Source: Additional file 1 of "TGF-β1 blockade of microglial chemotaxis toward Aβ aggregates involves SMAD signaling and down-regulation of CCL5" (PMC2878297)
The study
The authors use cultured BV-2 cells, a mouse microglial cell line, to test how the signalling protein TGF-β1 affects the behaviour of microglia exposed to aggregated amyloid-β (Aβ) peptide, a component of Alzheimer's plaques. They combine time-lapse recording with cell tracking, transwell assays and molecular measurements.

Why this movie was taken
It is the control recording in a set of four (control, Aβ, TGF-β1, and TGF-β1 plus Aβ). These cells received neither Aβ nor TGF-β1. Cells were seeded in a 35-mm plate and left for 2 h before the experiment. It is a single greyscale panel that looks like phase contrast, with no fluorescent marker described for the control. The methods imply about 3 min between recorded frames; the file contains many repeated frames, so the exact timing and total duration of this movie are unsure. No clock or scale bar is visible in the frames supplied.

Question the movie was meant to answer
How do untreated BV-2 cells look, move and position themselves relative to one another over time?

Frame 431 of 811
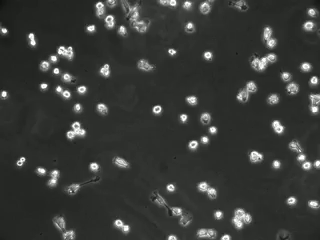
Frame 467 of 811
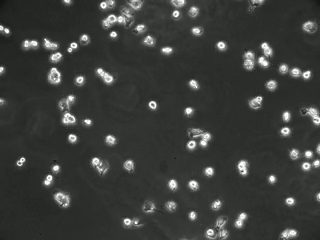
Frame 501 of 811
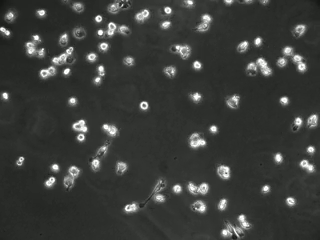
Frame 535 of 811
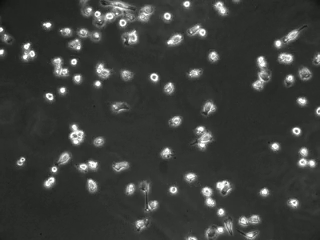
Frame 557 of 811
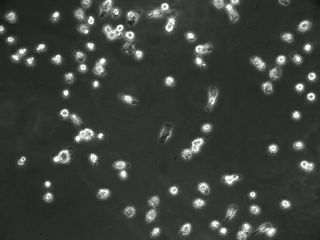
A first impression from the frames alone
Possible pickup of a small inert doublet by a crawling cell. Seen in the sheets: a very small two-lobed body stays almost fixed here from about 295 to 467. A granular cell just to its left seems to approach at 462-467. By 485 a larger granular cell occupies the site, at 501-508 it has dark spread margins, and by 531-535 no separate doublet is evident. Established knowledge: microglia clear dead cells by phagocytosis. Inference: this could be clearance of dead or dying cells in a culture with no added target. Displacement, overlap or detachment could look the same at this sampling.

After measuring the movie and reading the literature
Small remnant repeatedly touched, rejoined by microglia
In one untreated dish of mouse microglia, one tiny lobed body (perhaps a dying cell) met cells several times and was left free again at least once, and its last meeting cannot be told apart from being eaten, carried on the surface, or simply overlapped.

The first reader saw a small two-lobed body sit still in an untreated BV-2 culture and then vanish under a crawling cell. The meeting is real: a cell from the upper left touches it at 475-477, and no free body is seen afterwards. Whether this is ingestion cannot be decided. No cup or enclosed body is resolved, and the joint object, 117-175 pixels at first, falls to 80 by frame 519, so no lasting gain in volume is shown.

Two tests of surface carrying came out against it or were silent. The brightest spot of the supposed carriers is no nearer the rim than in ordinary cells, and a bead filter ranks them within the normal range of 78 control tracks. The test lacks a valid positive control. What remains is by eye.

By eye, the body has a history. A four-lobed body of 39 pixels comes free of a cell at 169-179. Cells join it at 187-211. Beads appear on the departing cell, and a lobed body comes free at 283-295. That these are one body is an inference I put at 45%. The firmest event is at 327-339, where a cell joins the free body and leaves it again about 2 pixels away and nearly unchanged in size. So 1 of 3 joins is shown to be reversible with the body recognisable.

The body is also not inert. Its area falls from 51 to 35 pixels, then doubles to 78 by frame 469, and it turns and shifts about 4 pixels while untouched. One other static doublet and the field-wide median do not change likewise. Local loosening, swelling after death and recovery of a living cell all stay open.

In one second case a round cell becomes three-lobed, shrinks to about 40 pixels and is joined by a cell at 243; it was not seen released. No clear join-and-release was found in the other movies; the screens of two were partial and the third could not be tested.

The source paper measures clustering and speed and does not describe remnants; Figures 1, 3 and 4 were viewed. Exchange of dying cells between phagocytes is known in zebrafish retina (PMC10820749). This is at most a new instance, from one body. A death dye, membrane label and pH-sensitive label at higher resolution would settle it.

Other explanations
1. Phagocytic clearance at 475-535 (first reader). For: contact, no free body afterwards, object larger at first. Against: no cup resolved, object shrinks to 80 px at 519, a bright lump is still seen by eye up to 547 (though such lumps are common in control cells). About 35%.
2. Overlap or adhesion without uptake. For: earlier join at 327-339 released the body; final lump at the rim by eye. Against: never seen free again up to 547, after which the cell meets others and cannot be followed. About 40%.
3. A small live or recovering cell. For: area doubles to the low end of ordinary cells, lobes fade, it turns and moves about 4 px untouched. Against: no protrusion or spreading. About 20%.
4. Local loosening or lift out of focus, or secondary swelling, explains the growth. For: edges soften as area rises, late free motion. Against: brightness rises. About 60% for the growth phase.
5. Beads seen during 83-167 and 211-289 are ordinary cell texture or shed cytoplasm, not a carried body. For: checks find no difference from controls. Against: lobed free body at both ends of the second stretch. About 40%.
6. Field-wide defocus or a splice at 427: not supported, from 1 static control object plus the field median.

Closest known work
PMC10820749 (opened by passage), nearest: in zebrafish retina dying cells are exchanged from Muller glia to microglia, and Muller cells wrestle for, split and pass cargo to neighbours. Same: a target changes hands before clearance. Different: labelled, in vivo, between named cell types; here unlabelled BV-2 cells on plastic, 1 body. What is left as new is only a possible join-and-release of a sister-cell remnant between cells of one microglial line.
PMC7612538 (opened by passage): uneven corpse burden in Drosophila macrophages; the passages found describe no dropping.
PMC7135884 (opened by passage): review; passage on secondary necrosis only.
PMC4669813 (abstract only): Mer mediates both tethering and phagocytosis of apoptotic cells.
PMC11524473 (abstract only): microglia clear microglial debris in zebrafish.
PMC6170572, PMC5655817 (abstracts only): anastasis.

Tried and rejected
My earlier statement of a serial edge-carrying relay at about 70% is withdrawn: two tests for a rim bead came out negative. Inertness until contact: rejected by motion at 457-467. Field-wide focus change or a splice at 427: not supported; the first control position (22,184) held no object and was replaced by (20,160). Aggregate area as proof of ingestion: rejected, since it returns to 80-104 px. Pickup rate: not calculable, as most of 15 small tracks were ordinary round cells that later moved or spread. S2 and S4 screening was dominated by Abeta-bright clusters and round cells.

